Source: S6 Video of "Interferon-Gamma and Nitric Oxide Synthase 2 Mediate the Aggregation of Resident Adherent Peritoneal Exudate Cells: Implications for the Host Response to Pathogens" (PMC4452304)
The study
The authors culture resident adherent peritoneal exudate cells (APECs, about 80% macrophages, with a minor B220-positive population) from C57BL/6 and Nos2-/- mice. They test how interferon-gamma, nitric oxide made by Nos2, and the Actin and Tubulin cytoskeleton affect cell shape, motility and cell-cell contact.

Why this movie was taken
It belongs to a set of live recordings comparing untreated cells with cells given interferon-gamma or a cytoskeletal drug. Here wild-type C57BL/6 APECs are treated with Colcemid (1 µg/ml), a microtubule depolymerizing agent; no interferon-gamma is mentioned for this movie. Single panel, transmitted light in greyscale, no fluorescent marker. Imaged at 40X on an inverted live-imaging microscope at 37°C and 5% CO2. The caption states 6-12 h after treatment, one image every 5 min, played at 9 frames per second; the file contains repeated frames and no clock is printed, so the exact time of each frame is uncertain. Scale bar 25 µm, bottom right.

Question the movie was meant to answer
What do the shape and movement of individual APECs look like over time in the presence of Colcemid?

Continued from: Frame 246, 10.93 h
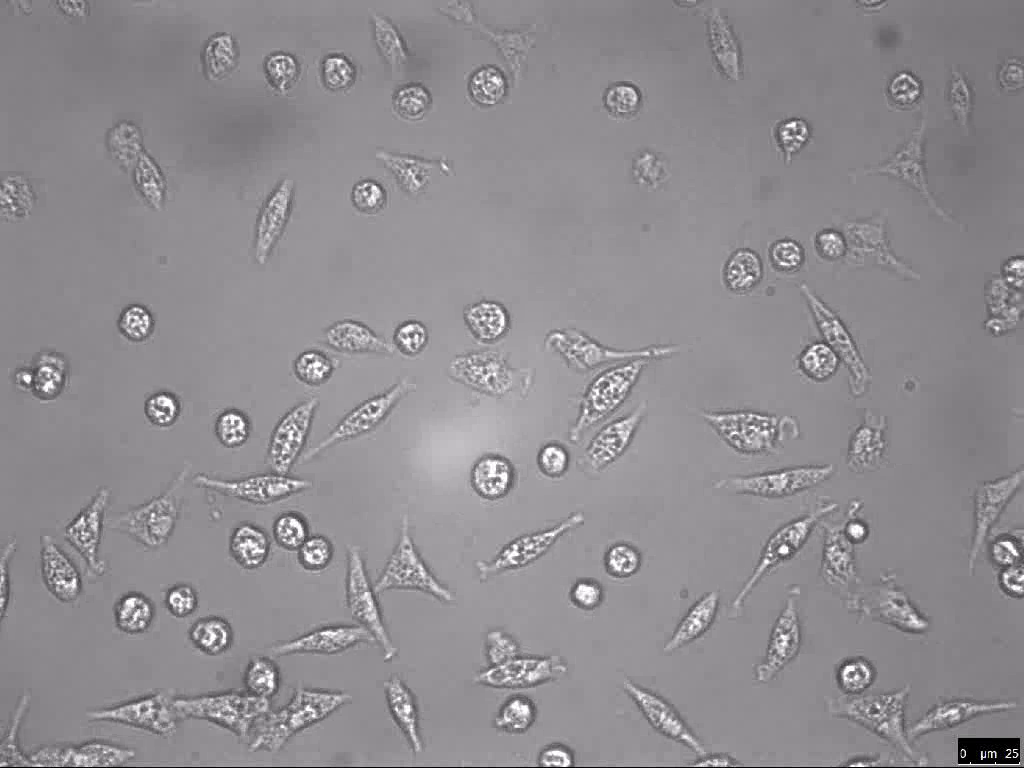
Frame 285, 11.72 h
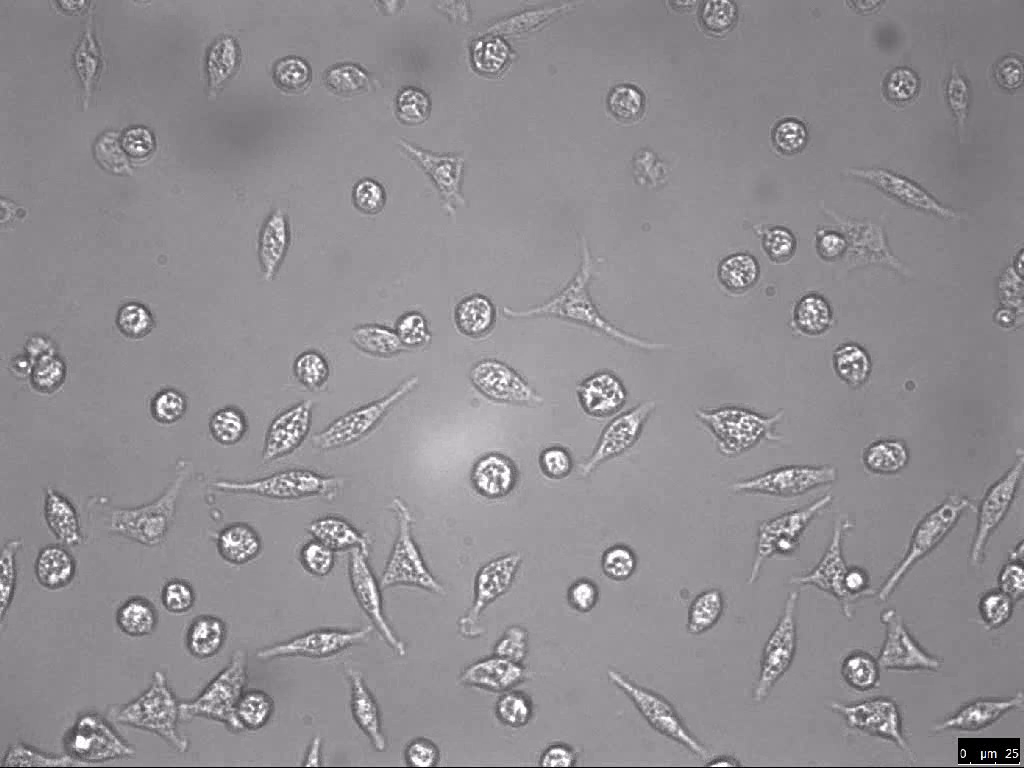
A macrophage now probably engulfs a neighbour, so uptake can still proceed in Colcemid. In the bottom-left corner, a small bright round cell meets a macrophage that raises a ruffled lobe beside it at 11.3-11.4 h; by about 11.6 h the bright body lies inside the macrophage's outline, next to a dark compartment. Overlap alone is less likely, because the macrophage's margin closes round it.

The long-tailed cell right of centre first stretches into a spindle, then from about 11.4 h opens a fan at its front, which soon narrows into an upward arm. This leaves a thin three-armed cell whose old tail tip has barely moved. Probably Actin assembled the fan, and myosin then pulled its margins inward between adhesions.

A compact member of the round trio sends a ragged process to a spindle's upper tip by 11.32 h, withdraws it, then re-extends by 11.44 h and stays. That cell was only resting, and mitotic arrest is unlikely for it.

Others go the opposite way: two spindles right of centre shorten into spheres. The folded sheet above the scale bar was brief, becoming a spindle on a new axis. One end of the lower-left chain also detaches, so those contacts are reversible.

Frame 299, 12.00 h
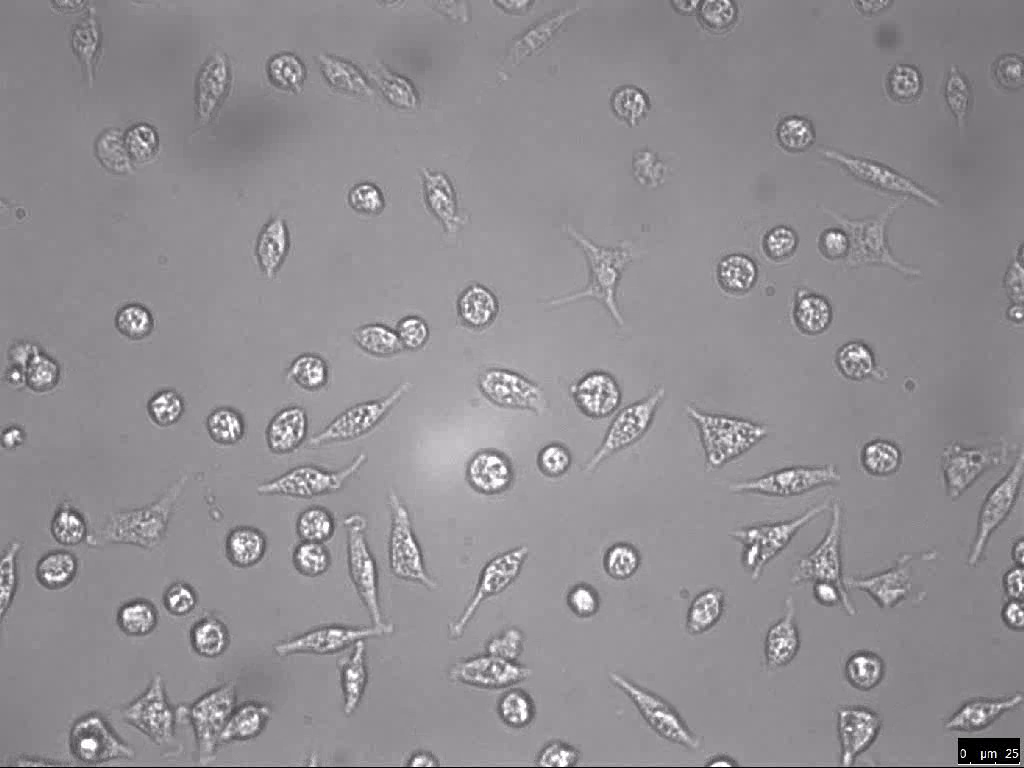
Without dynamic microtubules, macrophages still couple front assembly to rear withdrawal. The long spindle at the far right holds its tail until about 11.8 h, then draws it in and opens a ragged sheet at its opposite end, its body having moved about 30 µm. The triangle near the scale bar narrows, then ruffles and advances until its new arm reaches the macrophage above. Probably myosin pulls in each rear as its adhesions release, while Actin builds the new margin.

The three-armed cell shortens both old arms and becomes a compact four-pointed star, so its rear anchor finally gave way. The trio member withdraws its process by 11.82 h and is again a sphere beside its round neighbour, so that contact did not last.

The bottom-left macrophage rounds up around the bright body, which now sits in a dark-rimmed compartment, as expected after completed uptake. The bright particle at the spindle's flank instead repeatedly projects beyond its macrophage and turns rod-shaped, which argues against completed uptake there. Round, spindle and triangular cells coexist through 12 h, so shape remains dynamic; without a control, Colcemid's contribution stays uncertain.

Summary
Macrophages set their shape by balancing Actin-driven protrusion, myosin contraction and adhesion. Microtubules normally help stabilize the long axis. Colcemid should remove dynamic microtubules, though their loss was not visualized here. At 6.0-6.3 h the cells were compact but kept deforming and put out brief processes. Between about 6.3 and 6.5 h most flattened into ruffled sheets, so incomplete attachment may explain the early roundness. By 8.3 h many were spindles or concave triangles, probably shaped by tension between adhesions. Until 12 h single cells kept spreading, retracting, rounding and respreading. Some crawled a cell length or more, and some turned an old tail into a front or snapped back to a held tail (7.9-8.3, 9.7 and 10.9 h). Contacts ranged from brief touches to the lower central pair, which separated by 9.8 h. Rounded cells became commoner by 10-12 h, alongside persistent spindles and triangles. At least one sphere collapsed into a motionless remnant at 10.2 h and probably died, and one macrophage probably engulfed a small bright cell at 11.3-11.8 h. Some small round cells crawl many diameters; they may be B220-positive, but this is unproven.

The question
Individual APECs in Colcemid are diverse and changeable: compact at 6.00 h, flat and ruffled at 6.74 h, often elongated or angular at 8.30 h, then a mix of spheres, spindles and pointed cells at 10.09 and 12.00 h. They remain motile, mostly by reshaping locally, with intermittent travel and reversals best seen in the sequences at 6.9-8.3 h and 10.5-12 h. The movie answers the descriptive question clearly for shape and partly for movement, because only a few cells were followed and times are uncertain: the file holds 107 distinct images, which at one per 5 min would span almost 9 h and not 6 h. It cannot show what Colcemid caused: there is no time-matched untreated control, no pre-drug view and no tubulin label. The companion untreated culture, filmed at 18-24 h, also contains spheres, spindles and pointed cells, so these shapes alone do not identify a Colcemid effect.

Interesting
1. Most macrophages spread within three or four images, between 6.3 and 6.5 h. This could be a shared trigger, such as late attachment or a disturbance of the culture. The event is clear, its cause is not. Neither the untreated nor the cytochalasin D recording begins with such a step, so it is not a regular feature of starting a recording. Test: repeat with untreated and vehicle controls, log every handling step, and image paxillin and Actin.

2. Spheres roughly doubled between 8.30 and 12.00 h. Rising RhoA-myosin contractility, weakening adhesion, mitotic arrest or death could explain this. I am fairly sure of the increase, though cells enter and leave the field, and unsure of the cause. Respreading argues against arrest or death in some cells, while one collapsed sphere points to death. Arrest is probably a minor cause, since peritoneal macrophages in the mouse divide only at a low level (PMC4910019). Test: ROCK inhibition, DNA and phospho-histone H3 staining, and a death dye.

3. Old tails became new fronts. A long-lived rear adhesion might seed Actin assembly when microtubules cannot hold an axis. In T cells, microtubule loss activates RhoA and cuts migratory persistence, and ROCK inhibition restores it (PMC2808253). I am confident of the reversals but not the mechanism. Test: track reversal frequency with and without Colcemid and ROCK inhibitor, with labelled Actin and adhesions, then wash the drug out.

